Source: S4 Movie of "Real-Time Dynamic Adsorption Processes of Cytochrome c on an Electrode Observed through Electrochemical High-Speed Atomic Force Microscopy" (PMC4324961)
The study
The authors build a high-speed atomic force microscope (AFM) combined with an electrochemical cell, and use it to image purified horse heart cytochrome c (cyt c), a redox protein, on an electrode in solution. The electrode is gold (111) coated with a self-assembled monolayer of 11-mercaptoundecanoic acid (MUA), a carboxylic acid-terminated thiol.

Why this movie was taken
It tests the effect of high ionic strength on an electrode already loaded with cyt c in 10 mM sodium phosphate buffer, pH 7.0. Part of the solution was replaced with concentrated NaCl (final 1.13 M), added at 0 s. Single panel, no cells and no fluorescence: the image is AFM surface topography, in which brighter presumably means higher (no height scale is given). Field 150 × 150 nm, axes in nm; 2 frames per second, played at 10-fold speed. The printed clock runs from -13 s to 166 s; the caption gives a total time of 184.5 s.

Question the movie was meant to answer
Does the surface of the cyt c-loaded electrode change after NaCl is added, and if so how and when?

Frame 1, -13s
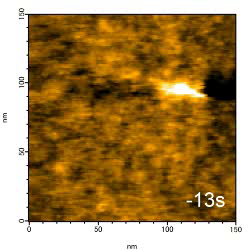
Cytochrome c is sitting on the electrode in low-salt buffer, where electrostatic attraction should be strong. This small globular protein, roughly 3 nm across, normally carries electrons between membrane complexes in mitochondria. It docks through a ring of lysines around its exposed heme edge, which leaves it strongly positive at pH 7. The MUA monolayer imitates an acidic docking partner: its thiols anchor to gold, and its outer carboxylic acids, partly ionised, offer negative charge to those lysines. In 10 mM phosphate, charges are screened only over about 2–3 nm; at 1.13 M NaCl that range shrinks to about 0.3 nm. The salt therefore tests whether charge alone holds the protein: loosely paired molecules should leave, while those held by hydrophobic contacts, hydrogen bonds or unfolding could stay.

Thirteen seconds before the salt, the surface is finely mottled almost everywhere, consistent with a crowded protein layer, although single molecules are not resolved and monolayer roughness could contribute. One tall body, some 30 nm long, is far too wide for a single cytochrome c and is probably a protein clump or a surface defect. The deep patch beside it could be a bare pit, but lies along the same scan lines, so tip feedback or line levelling may exaggerate it.

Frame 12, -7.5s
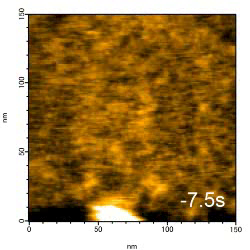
The cytochrome c layer is still in low salt and shows no loss of protein; what changes is which part of the electrode lies under the tip. The fine mottling persists, as expected while lysine–carboxylate attraction is barely screened, and much of its pattern is recognisable from one scan to the next. Part of it is therefore real relief that outlasts 0.5 s, either protein held in place or the underlying monolayer, with noise or mobile molecules adding the rest.

The tall body creeps about 14 nm in 4.5 s and the mottling creeps about 12 nm with it, so this is sample drift. Between -8.5 and -8 s the whole relief then slides some 45 nm in the same direction, which carries the body out of the field. The body cut off at the opposite edge at -7.5 s enters from the other side, so it is a different one. None of this can be a salt effect yet. The first body's ragged, changing outline suggests soft, loosely held material, probably aggregated protein, or unstable tip tracking.

The deep patch now flanks the new body on both sides along its scan lines, so it is probably a levelling or feedback effect rather than a bare pit.

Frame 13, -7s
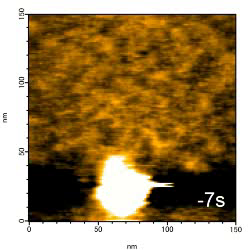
The cytochrome c-loaded surface is moving under the tip as one piece, with no sign that the layer itself has changed. The tall body slides about 35 nm farther into the field, and the mottling in the middle of the field moves the same distance in the same direction, while the far part of the -7.5 s scan already matches -7 s. The sample therefore jumped partway through the -7.5 s scan. That rules against a clump crawling across the protein, and it continues the slide that carried the first body out. Relief that keeps its spacing through such jumps is fixed to the electrode, though whether it is protein or the underlying monolayer remains unclear.

The body, now whole, is about 45 nm across, clearly larger than the first one, and is probably an aggregate or a defect. Its thin sideways spike is probably the tip failing to follow a steep edge, or dragging loose material. Mottling resumes beyond the body, and the dark bands match its scan lines, which again argues against bare pits.

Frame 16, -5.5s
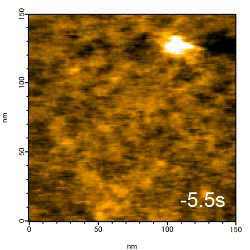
The cytochrome c layer still looks intact in low salt; the sample has jumped back and an earlier patch of it lies under the tip again. The large body holds its place from -7 to -6 s, so the sample moves in steps rather than by steady drift. The -6 s scan catches the return jump midway: the large body still sits where it was, while a smaller body, about 25 nm wide, appears at the far side. By -5.5 s the relief has moved about 63 nm back and the large body is out of the field.

The small body is almost certainly the one seen from -13 to -8.5 s. The mottling now matches the field of -8.5 s displaced by about 18 nm, and the body is displaced by the same 18 nm. So neither body detached or crawled, and the layer kept much of its pattern through 3 s and two jumps, as expected for protein held firmly in low salt, or for fixed monolayer relief. The small body's dark flanks are weaker than the large one's, as expected if taller bodies cause deeper feedback or levelling artefacts.

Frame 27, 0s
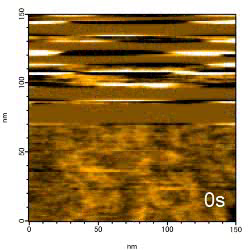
The salt arrives now, but cytochrome c has not yet shown a response to it. Up to -1 s the layer stays mottled in low salt, and the small body holds its place to within about 10 nm. Its core is therefore anchored, while its outline and thin trailing tail change from scan to scan, suggesting a loose edge or poor tip tracking.

At 0 s about half of the scan breaks into streaks and blank bands, while the rest still shows mottled relief like that seen before. Adding the solution most likely jolted the cantilever or broke its contact, so the blank bands are missing data, not stripped electrode, and the body's fate is unknown.

Ions screen charge almost instantly once they reach the surface, so mixing probably sets the start of any electrostatic release. Bound cytochrome c may then leave more slowly, because several lysine contacts must let go together and molecules can rebind.

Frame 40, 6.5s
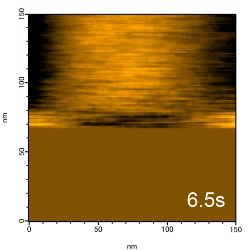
Cytochrome c is probably meeting the salt now, but its response is hidden because the tip has lost the surface. The scan is blank from just after 1 s through 6 s, apart from a short band at 1.5 s that has no mottling either. This supports reading the earlier blank bands as lost contact; stripped electrode should still show monolayer or gold relief.

Signal returns partway through the 6.5 s scan, but without the protein layer's mottling. Nearly every line has the same broad arch, low at both ends and high in the middle, after a few lines with the opposite shape. A profile repeated like this is probably the cantilever or scanner settling back into contact, not a mound of protein with bare margins.

Salt diffuses about 100 µm in a few seconds, and stirring from the addition would speed its arrival, so lysine–carboxylate bonds may already be weakening. Any cytochrome c lost in this gap cannot be timed, and the tip may return to a different patch.

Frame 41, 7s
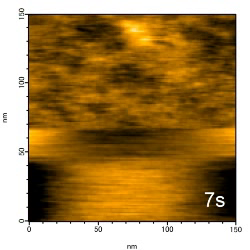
Cytochrome c has probably not been stripped wholesale in the first seven seconds of salt. Partway through this scan the tip regains the surface, and fine mottled relief much like that before 0 s returns abruptly across more than half the field. Below it, the smooth arch carries on from the 6.5 s scan and flips to its opposite shape just before the relief begins, which supports reading it as the tip's re-approach, not protein topography.

Persistent relief would fit molecules held by more than charge, slow release through many lysine contacts, or salt that has not fully mixed here. Monolayer or gold roughness could also contribute, so mottling alone does not prove the protein stayed. Low patches 10–20 nm across may be gaps in the layer, but similar ones existed before the salt.

A raised body about 25 nm wide may be the earlier small aggregate, though its identity is uncertain after lost contact.

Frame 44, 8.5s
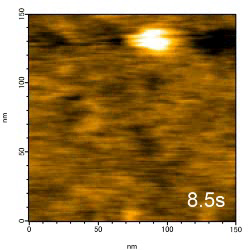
Cytochrome c still seems to cover the electrode about eight seconds into the salt: with contact regained over the whole field, mottled relief fills it and no broad bare area has opened. Two low patches 10–15 nm across near the middle persist from 8 to 8.5 s, moving only a few nanometres, so they are real relief, either gaps between proteins or hollows in the monolayer.

The fine mottling is clear at 8 s but smoother and more streaked at 8.5 s. Molecules loosened by screening could blur like this as the tip nudges them, but 7.5 s was also streaked, so unsteady tracking after re-contact explains it as well.

The raised body is faint and broken up at 7.5 s, then compact at 8 s and taller and about 28 nm wide at 8.5 s. It lies about 15 nm from where the small aggregate lay before 0 s, and the fine relief at 8 s best matches the pre-salt relief when displaced by about the same amount. The tip has therefore probably come back to the same patch and the same anchored aggregate, whose growth in height is mostly recovering tip tracking; released protein collecting there is possible but unproven. Its dark flanks deepen as it rises, again suggesting an artefact.

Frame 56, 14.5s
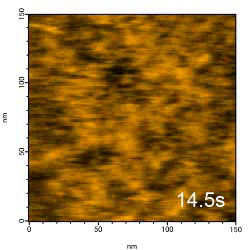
About eleven seconds into the salt, the protein clump, if that is what the raised body is, comes apart. It stays compact and tall through 10.5 s, then spreads into a low, ragged patch about 35 nm wide by 12.5 s, shrinks to a faint rise by 13.5 s and is not recognisable at 14.5 s. It fades where it lies while the relief around it does not jump, so it was not carried out of the field, and a rigid gold defect is unlikely. The same body held together for the 13 s before the salt, so screening probably loosened contacts between its molecules, perhaps with the tip sweeping them away. Its dark flanks weaken with it, again as artefacts would.

The cytochrome c layer has no broad bare area, and its relief recovers about the strength and grain it had before the salt. It is less steady, though. Before the salt, scans 4 s apart resembled each other almost as much as successive scans; now that resemblance falls by roughly half over 4 s. Low patches 10–20 nm across come and go. Molecules may be loosening and rearranging, an early sign of screening before any clear net loss, although a tip still settling after re-contact could contribute.

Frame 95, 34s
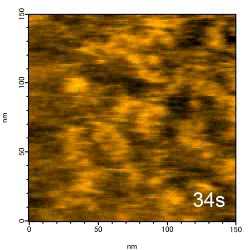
The cytochrome c layer is probably thinning and breaking into patches, the first sustained change consistent with a salt response. It is still fairly continuous through 21 s, but low areas widen and begin joining from about 24 s. By 34 s raised patches 15–40 nm across stand between them. One compact patch and a larger central one stay near the same places from 27.5 to 34 s, and a deep gap about 15–20 nm wide persists from 31 s, so lasting gaps have now formed. This gradual change in patch size makes improved tip tracking alone a weaker explanation for the coarsening.

Screening probably lets loosely held molecules leave over tens of seconds, each departure removing support from neighbours. It also weakens repulsion between these positive proteins, so some may gather into the patches instead of leaving. The low, streaked areas could be exposed monolayer or hold proteins too mobile to resolve; without a height scale, the amount lost is unknown.

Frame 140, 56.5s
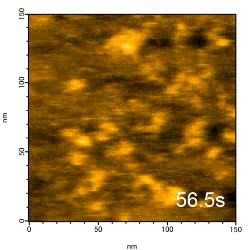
Cytochrome c appears to keep leaving the electrode, so its patchy layer is now eroding into separate islands. The broad central patch of 34 s breaks up by about 45 s and leaves only a remnant some 10 nm wide, while smoother, low ground spreads between the survivors. Loss is gradual and uneven. Several islands, including the compact one noted earlier, hold their places through 56.5 s, which argues against sample drift, yet their outlines change between scans.

Molecules at island edges, with fewer neighbours, probably let go or exchange first, perhaps helped by the tip. An island 15 nm across could hold roughly 15–20 molecules if it is one layer thick. Those remaining may be held by hydrophobic contacts, partial unfolding or monolayer defects. One large island looks taller and more compact at 56.5 s, so some clustering is possible.

The deep gap I called lasting is indistinct by 45 s: either its surroundings dropped to its level or protein moved in.

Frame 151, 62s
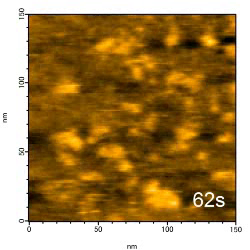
The cytochrome c islands mostly stay on the electrode through this interval, and they exchange or rearrange material more than they disappear. Most shift together by about 6 nm in the same direction over 5.5 s and keep their spacing, so the sample is now drifting slowly beneath the tip. The shared motion also means that these islands are real, anchored relief, probably protein held by contacts that 1.13 M salt does not break.

The islands still change shape. The large one that looked taller at 56.5 s is lower and two-lobed by 62 s, so its clustering did not last. The lower one, drawn out at 56.5 s, is a compact block about 25 nm wide again, as it was at 54 s; its core barely changes, so only loose edge material came and went. A patch near the edge of the field strengthens around 59 s and persists. Screened repulsion may let molecules regroup or rebind, though the tip could also push loose ones together. Net loss is not obvious here, so desorption may be slowing as the weakly held population runs out.

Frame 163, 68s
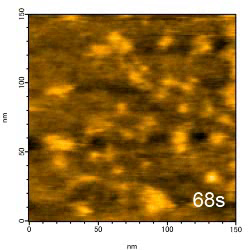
Cytochrome c is still being lost, but slowly and locally, with some islands shrinking while their neighbours hold. The clearest case is an island about 18 nm wide near the centre of the lower half: it narrows from about 65 s, and by 68 s only two faint specks remain. A smaller neighbour also weakens, and low ground opens beside them. Most islands again shift together by 5–7 nm, so drift continues but cannot explain this uneven loss. Edge molecules probably detach first, leaving a core with fewer neighbours that then gives way, perhaps helped by the tip.

The large block near the bottom keeps most of its area, suggesting firmer anchoring there. The island I described as dividing at 62 s is joined again at 64–66 s, so that split was not lasting, and its two lobes at 68 s may be equally temporary. Near the edge, a drawn-out patch becomes a compact peak at 68 s; one scan cannot distinguish clustering from tip tracking.

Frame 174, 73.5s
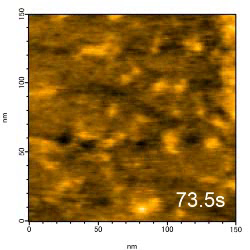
Cytochrome c keeps thinning unevenly, with some islands eroding while the most firmly held one draws in. The joint sideways shift of about 6–8 nm is again drift, which also explains why the raised ground at one edge of the field widens. Beyond that shift, the upper two-lobed island rejoins from 69 to 71.5 s, then lowers to a flat strip by 72.5 s, and a nearby chain dwindles to two specks.

A hollow about 10 nm wide opens beside another island by 69 s, deepens around 71 s and travels with the drift. Molecules probably left there, although it shares scan lines with other dark patches, so feedback or levelling may exaggerate it.

The large lower block loses its upper corner and gains a tall core from about 71 s, variable in height but still present at 73.5 s. Screened repulsion may let its molecules pack or stack, or the tip may compact them. The compact peak of 68 s fades within two seconds, so it was not lasting clustering.

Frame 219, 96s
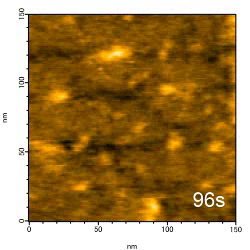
Cytochrome c now remains mainly in a few persistent islands, and the layer changes more slowly than at 24–56 s. The upper strip gains a tall core by 81 s and keeps it through 96 s, so the lowering I described at 72.5 s was not lasting loss. Screened repulsion may let molecules pack or stack there, though better tip tracking could also raise it.

Between the islands a narrow, curved furrow some 60–80 nm long now stands out. It moves with the drift and curves across the scan lines, so it is real relief, probably in the gold or monolayer and no longer buried. That suggests the smooth low ground is mostly electrode from which protein has left.

Loss continues locally: an island near the upper right fades by 85 s and stays faint. A neighbouring pair joins into a bar, separates by 92 s, then keeps only one strong partner at 96 s, too recent to call lasting. The compact island below it and the lower block survive despite outline changes, probably through contacts beyond charge or at monolayer defects.

The drift reverses after 77 s, carrying most islands back about 10 nm; the raised ground at the field edge is therefore leaving view, not desorbing.

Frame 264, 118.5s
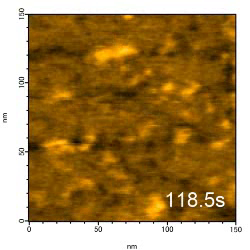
Cytochrome c has largely stopped leaving: over these 22 s the same few islands persist and mostly flicker in shape, so the weakly held population has probably gone. The upper strip, compact island, lower block and lower-left group all keep their places apart from a shared back-and-forth drift of about 3–6 nm, and scans many seconds apart now look nearly as alike as successive ones. Bridges between neighbours come and go, and the partner that was weak at 96 s is back by 100 s, so that was not loss. Molecules may be hopping or rebinding around anchored cores, though tip pushing and noise could produce similar flicker.

The main island of the lower-left group, weak at 96 s, is strong again from 99 s in the same place. Molecules may have rebound there, but it had been lying near the edge of the field, where tracking and levelling are less reliable. The upper strip's tall core levels by about 103 s into a more even strip some 30 nm long, so the stacking I suggested did not last. A small island below the lower-left group dims by about a third from 103 s but remains, so little or no material left there.

The survivors probably rely on contacts that screening cannot break, although fixed monolayer or gold relief could contribute to their constant positions.

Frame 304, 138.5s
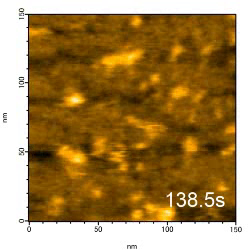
Cytochrome c shows no clear net loss over these 20 s, and material seems to gather at two places. One is the surviving island that lies alone between the upper strip and the lower-left group. It dims for about a second at 118.5 s, recovers to its earlier strength by 120–122 s, then gains a taller, compact core about 15 nm wide from about 131 s onward. The upper strip does not brighten in step, so a display-scale change is unlikely. With their mutual repulsion screened, loose molecules may be collecting or stacking there, although compaction by the tip or better local tracking could also raise it.

The other is the low ground between the lower-left group and the compact island. From about 121.5 s, thin, streaked strands appear there and strengthen through 135 s, changing course between scans. They are probably weakly held molecules that hop, rebind from solution or spread from neighbours, or are dragged by the tip.

The main islands keep their spacing while drifting together by about 8 nm. So the remaining protein is probably a firmly held set of islands with a mobile fraction around them.

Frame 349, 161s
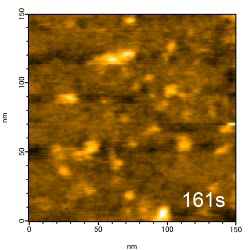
Cytochrome c shows no broad net loss, but some held and mobile material shifts or leaves. The thin strands between the lower-left group and the compact island break up by 142 s into a few small specks, which mostly stay in place through 161 s. Loose molecules there probably desorbed or joined anchored neighbours.

The clearest change is in the lower-left group. Its main island keeps most of its height to about 153.5 s, then spreads into a bar that reaches its neighbour and dims, while the neighbour strengthens by 160–161 s. Molecules may have migrated or rebound next door, or the tip dragged them; either way, part of an island that survived much of the high-salt period is not permanently fixed. Near the upper right, one member of the pair fades by about 150 s and stays faint, suggesting local loss.

The lower block loses its side arm, and from about 143 s a tall core about 10 nm wide persists. With repulsion screened, molecules may stack there, but the tip could also compact them. The upper strip looks taller at 157–161 s, too recent to call lasting. The lone island's core is flatter at 161 s, so the gain I noted at 138.5 s was less steady than it seemed. Shared drift of about 8–10 nm explains the main islands' displacement.

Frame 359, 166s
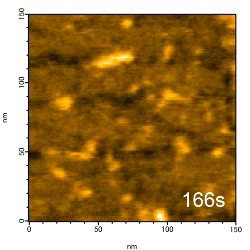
Cytochrome c shows no broad further loss over these last five seconds, so most of what remains behaves as a firmly held residue, but one island gives way. The upper strip, lone island, compact island and lower block persist and keep their spacing, shifting together by only about 3 nm, which is drift. The upper strip stays tall in every scan, extending what I called too recent at 161 s, and the lower block keeps its core while lying at the edge of the field.

In the lower-left group, the former main island finishes fading: by 164–166 s only faint streaks mark its place. Its neighbour stays strong as a curved body with a tail pointing back toward the lost island, and a small spot below also holds. The tail breaks and reconnects between scans, as loose molecules passing between sites or dragged by the tip would. Because this loss comes with gain next door and is not explained by drift, at least this island was probably movable protein, not fixed gold or monolayer relief.

Overall, the layer thinned mainly from about 24 to 70 s, well after the salt was added. Charge attraction probably held much of the protein; the rest probably has additional contacts, though some fixed relief could be monolayer or gold.

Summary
Cytochrome c, positively charged through the lysines around its heme edge, binds the acidic MUA monolayer largely by charge attraction. Strong salt screens that attraction. Before NaCl (-13 to -0.5 s), a finely mottled, fairly steady relief consistent with a crowded protein layer covers the electrode; the sample jumps twice and carries a second, larger body briefly through the field. The addition at 0 s breaks tip contact, so almost nothing is recorded from about 1 to 6.5 s. Mottled relief is back by 7–8 s, probably on the same patch shifted by about 15 nm, so wholesale stripping is unlikely. From about 8 to 15 s the relief is less steady than before the salt, and a raised body, probably a protein clump, disperses. The layer stays fairly continuous to about 21 s, opens into patches from 24 to 34 s, and erodes into islands by 56.5 s, with local loss to about 96 s. A curved furrow in the low ground suggests bared electrode. After that most islands persist to 166 s, drifting together while edges and cores change, but one fades near the upper right by about 150 s and another is lost at 154–166 s while its neighbour strengthens. Salt probably released weakly held molecules over tens of seconds and left a residue held by additional contacts.

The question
Yes, the surface changes: a nearly continuous mottled layer becomes separate islands on smoother, lower ground. The first hint is restless relief and a dispersing clump by 8–15 s; thinning becomes clear from about 24 s, is fastest to about 56 s, advances more slowly to about 96 s and then nearly stops. Compare -3, 34, 96 and 166 s; the last two share much the same island pattern. The movie answers the visible change and its timing well. It answers the cause only partly: contact loss hides the first seconds, there is no height scale or salt-free control, and clustering, tip removal and fixed relief cannot be fully excluded. The authors' adsorption movie (S1) helps: on an MUA electrode with almost no voltammetric protein signal the surface is finely grained with shallow hollows, and spots and clumps then appear and give way to a continuous, streaked surface as the signal grows. The salt movie runs roughly the other way, which favours desorption.

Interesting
1. Clear thinning lags salt addition by about 20 s, but unsteadiness comes first: before salt, scans 4 s apart are almost as alike as successive ones, while just after it that likeness falls by about half. Molecules may loosen and move before they leave, with several lysine contacts having to break together; slow mixing, tip sweeping or a settling tip could contribute. Moderate confidence in the sequence, low in its cause. Test with rapid solution exchange, lysine mutants, a salt series, and imaging only before and after.

2. Most islands that survive to 166 s already stand as higher patches by about 25–35 s, as if the layer wore away around firmly held cores. These could be partly unfolded or hydrophobically held protein, or protein at monolayer defects. High confidence that they are anchored, moderate that they are protein. Image the same patch before loading, measure heights, and use voltammetry to ask whether the residue still transfers electrons.

3. Anchoring is not absolute. At 154–166 s one long-lived island stretches toward its neighbour and vanishes as the neighbour strengthens, and strands appear and disperse at about 121–142 s. This could be migration or rebinding once repulsion is screened. High confidence that the island is lost, low in the mechanism, since the tip may move molecules. Vary tip force and scan rate, and flush away free protein.

